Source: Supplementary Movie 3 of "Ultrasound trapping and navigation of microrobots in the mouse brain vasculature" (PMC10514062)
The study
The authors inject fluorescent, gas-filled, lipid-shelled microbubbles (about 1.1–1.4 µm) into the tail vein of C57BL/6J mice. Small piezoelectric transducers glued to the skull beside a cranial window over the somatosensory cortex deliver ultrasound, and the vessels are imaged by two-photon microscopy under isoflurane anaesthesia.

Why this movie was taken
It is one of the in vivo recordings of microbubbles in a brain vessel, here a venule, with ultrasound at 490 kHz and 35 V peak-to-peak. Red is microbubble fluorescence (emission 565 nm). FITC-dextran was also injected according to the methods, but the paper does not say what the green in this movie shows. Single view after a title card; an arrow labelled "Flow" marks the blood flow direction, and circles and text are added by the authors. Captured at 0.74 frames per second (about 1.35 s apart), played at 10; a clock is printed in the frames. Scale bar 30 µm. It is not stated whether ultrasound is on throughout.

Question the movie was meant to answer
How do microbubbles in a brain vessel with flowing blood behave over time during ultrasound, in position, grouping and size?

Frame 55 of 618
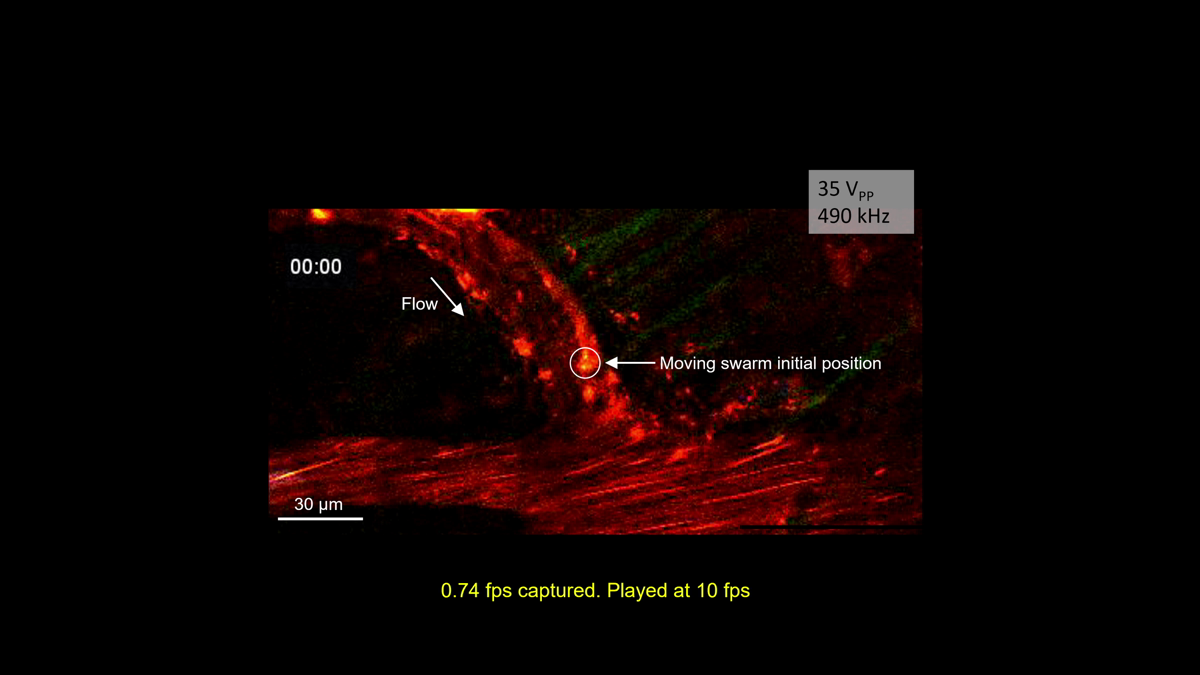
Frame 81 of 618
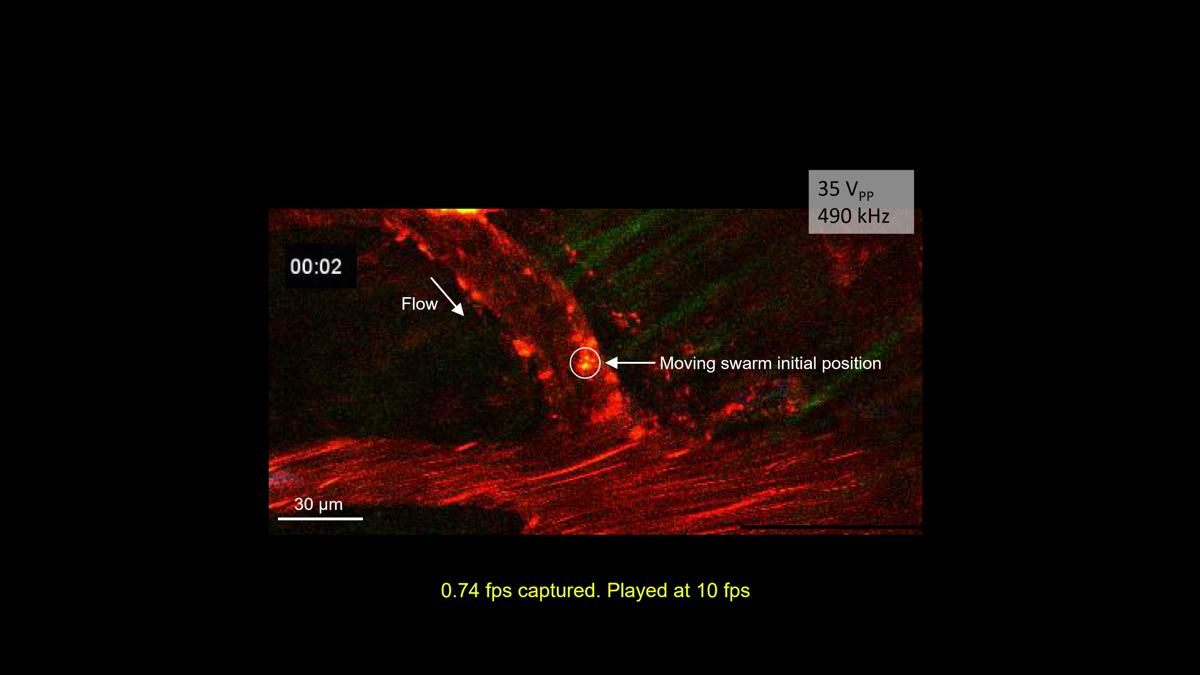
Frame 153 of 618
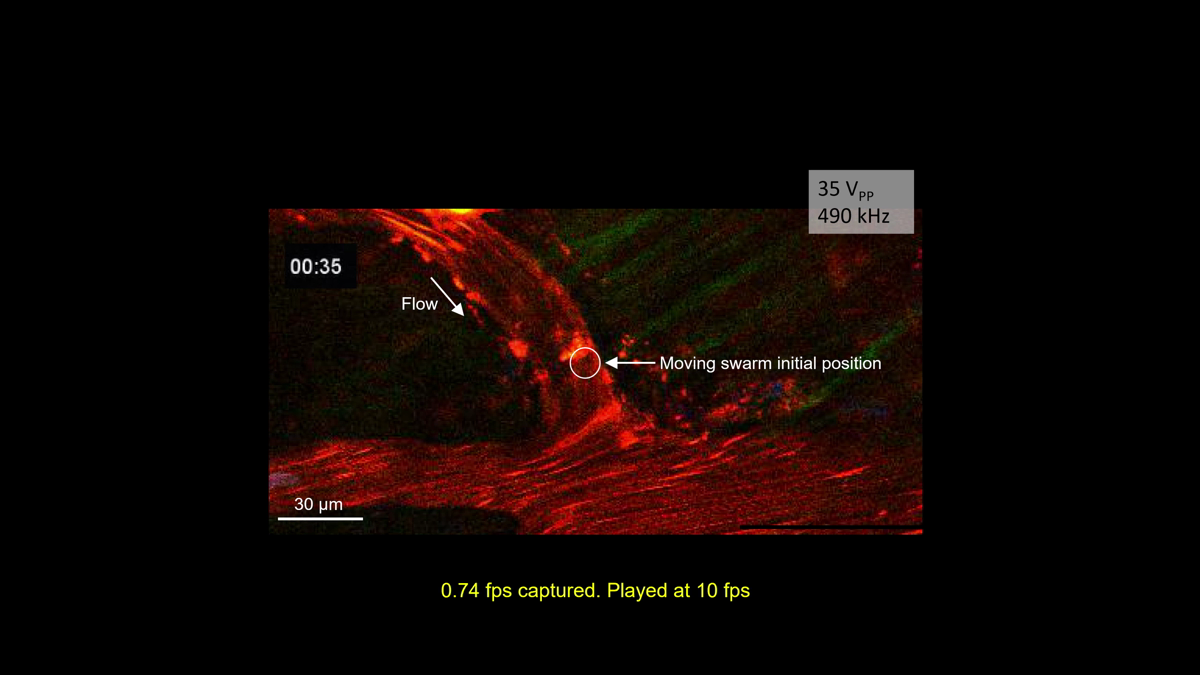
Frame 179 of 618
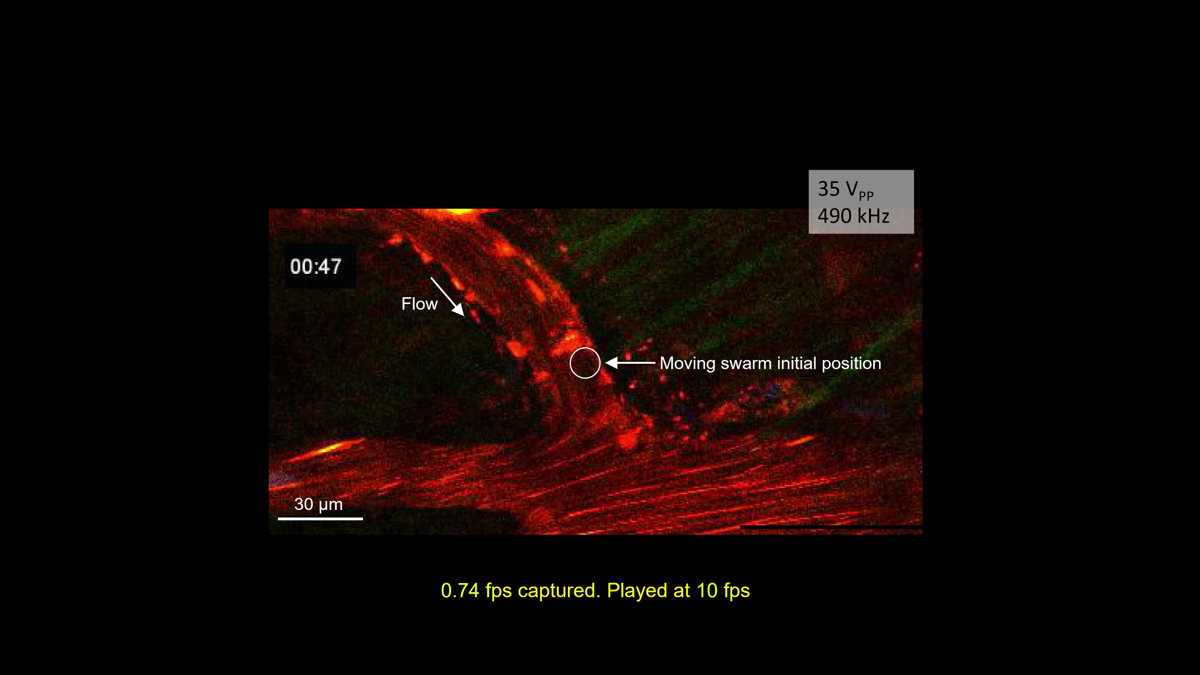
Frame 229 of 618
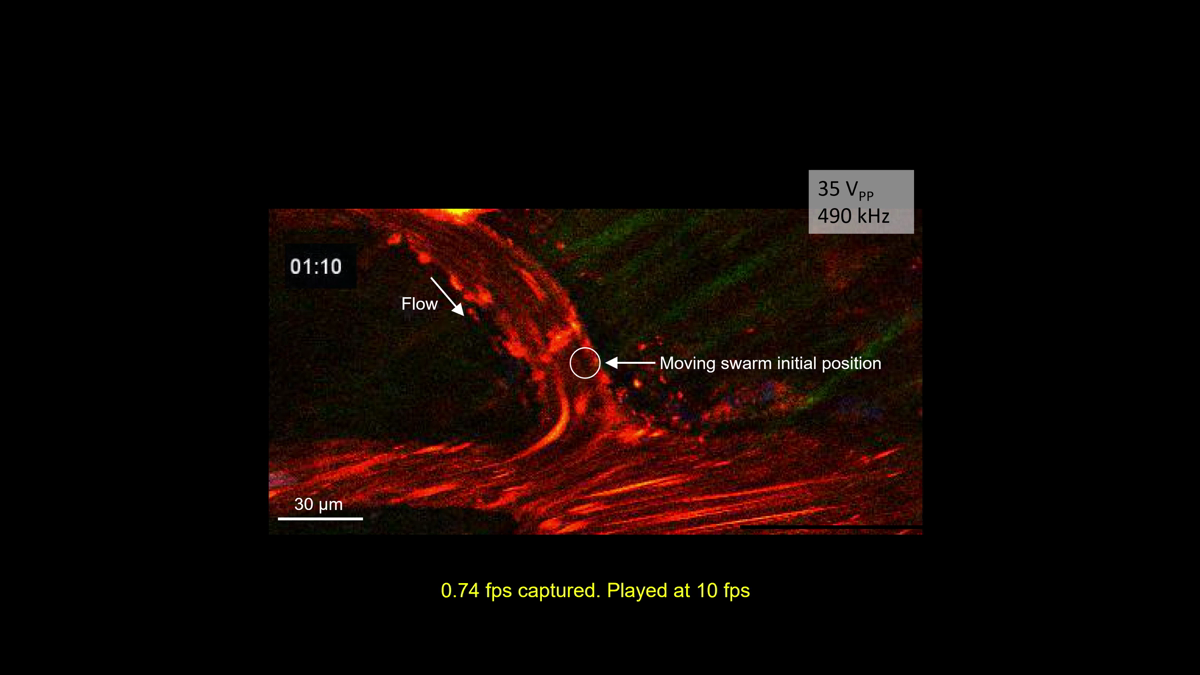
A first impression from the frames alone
Neighbouring bubble patches under the same sound respond differently: one climbs, others stay fixed. Seen: the marked cluster travels about 22 µm upstream while the patch on the facing wall, a vessel width away, and the row near the inlet show no comparable upstream travel. Established: at 490 kHz the wavelength in soft tissue is about 3 mm, roughly a hundred times the venule's width, so the incident field should vary little across this view and standing-wave nodes cannot set spacings of tens of micrometres. Inference: the difference must come from something local, such as adhesion or cell uptake, bubble size and resonance, cluster size, wall orientation relative to the sound, lower shear on the outer wall of the bend, or a cell carrier. Mobile swarms may therefore be a selected subset of retained bubbles.

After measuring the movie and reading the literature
Only one of several bubble patches moves upstream
In one mouse brain venule under ultrasound, one of five tracked red patches or patch groups crept about 20 µm, mostly against the blood flow, in four minutes while the other four stayed with the tissue, which the authors themselves report, although nothing shows that the fixed patches are all bubbles.

What could not be tested comes first: no movie opened has frames before bubbles, with ultrasound off, or with the transducer direction reversed for this vessel. So the cause of the difference, and whether the fixed patches are bubbles, are both untested.

What is seen is solid for this one vessel. Of five drift-checked patches or patch groups, one moves and four do not. Using unique frames, the record lasts about 240 s; the printed clock freezes at 02:20. The marked cluster goes 20.6 µm, 18.6 µm of it upstream, at 0.08 µm/s on average. A space-time plot shows a stepwise climb with a stall between about 70 and 130 s, while the facing wall gives flat bands that bow slightly and return. The bow is tissue drift of about 2 µm, shared by background fibres. Relative to those fibres the facing-wall patches stay within 0.8 µm, the inlet row within 1.0 µm and the junction patch within 2.3 µm.

Several measurements limit this. Against extravascular debris the fixed patches show 0.6-1.1 µm net upstream, so small motion is not excluded. Raw tracks of one row patch and one lower outer-wall patch wandered more, 6.8 and 4.5 µm at most. Constant shape looked like evidence for cells, but debris that should be rigid failed the same test, so I do not use it. In Movie 4, two of four objects move, not one. Movie 2 is judged largely by eye, and Movie 1 offers no contrast.

The first reader's physics is a fair inference: a wavelength near 3 mm should not produce nodes tens of micrometres apart, so the difference is probably local. Which local factor acts cannot be told. The mover is brightest, but brightness is confounded, and the paper reports similar upstream speeds across swarm sizes.

The paper already reports the finding. Its Discussion names Supplementary Movie 3 as a case where several swarms formed and only one navigated. Its supplement says swarms tend to stay where they form, held by secondary Bjerknes attraction to the wall, and plots 0-25 formed against 0-5 navigated per vessel. A reviewer asked the same question. Fig. 6c traces this swarm, and Fig. 6a shows a mover joining a fixed wall swarm. The nearest outside work opened sees frozen and moving bubbles in a microchannel and blames near-wall drag.

Verdict: real, ordinary and already published; only the identity of the fixed patches stays open.

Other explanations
(These overlap and do not sum to one.) (1) Most fixed patches are not free swarms but perivascular or adherent cells, dye deposits or autofluorescence. For: tissue-locked, at the lumen edge, present from the first frame, similar red spots outside the vessel. Against: Fig. 6a, in a similar-looking bend, labels a left-wall patch 'Swarm at wall, 2' that another swarm joins (match by eye only); the shape test that seemed to favour this failed its control. About 0.35. (2) Wall orientation or shear at the bend: the paper reports that response depends on channel angle to the transducer, but the junction patch on the outer side is also fixed. About 0.2. (3) Cluster size: the mover is the brightest (about 480-530 against 260-340), but display scaling, saturation and depth confound brightness, and the paper reports similar upstream speeds across swarm sizes, which counts against it. About 0.2. (4) Cell carrier: 0.08 µm/s is about 5 µm/min, within leukocyte crawling range from memory, not tested; no cell label. About 0.15. (5) Tissue drift: excluded as the cause of the 20 µm move (about 2 µm, mostly sideways).

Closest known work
Nearest: PMC10514062 (source, opened): same movie, same observation, explained and counted. What is left as new is only the drift-corrected size of the difference and the unanswered question of what the fixed patches are. Nearest outside it: PMC13264341 (passages opened): bubbles in a flowing microchannel at 1.125 MHz divide into moving and 'frozen' regions, at random places under 0.1 wavelength, attributed to near-wall drag and not acoustic trapping; same difference under one field, but in vitro, short pulses, no upstream travel. Search hits only, not opened: PMC7605868, PMC6187510.

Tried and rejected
Phase correlation on whole sub-regions was pinned at zero by drawn labels and flow streaks; replaced by windowed registration. 'debrisB' in a check was pinned to the drawn arrow and 'debrisA' jumped onto it; both discarded. The last fibre blocks jumped by about 8-10 µm when the final-position label appeared and were left out. Shape persistence was dropped as evidence because extravascular debris, the rigid control, also lost correlation. Automated peak finding in Movie 2 locked onto a drawn label. A first Movie 4 script ran out of memory.

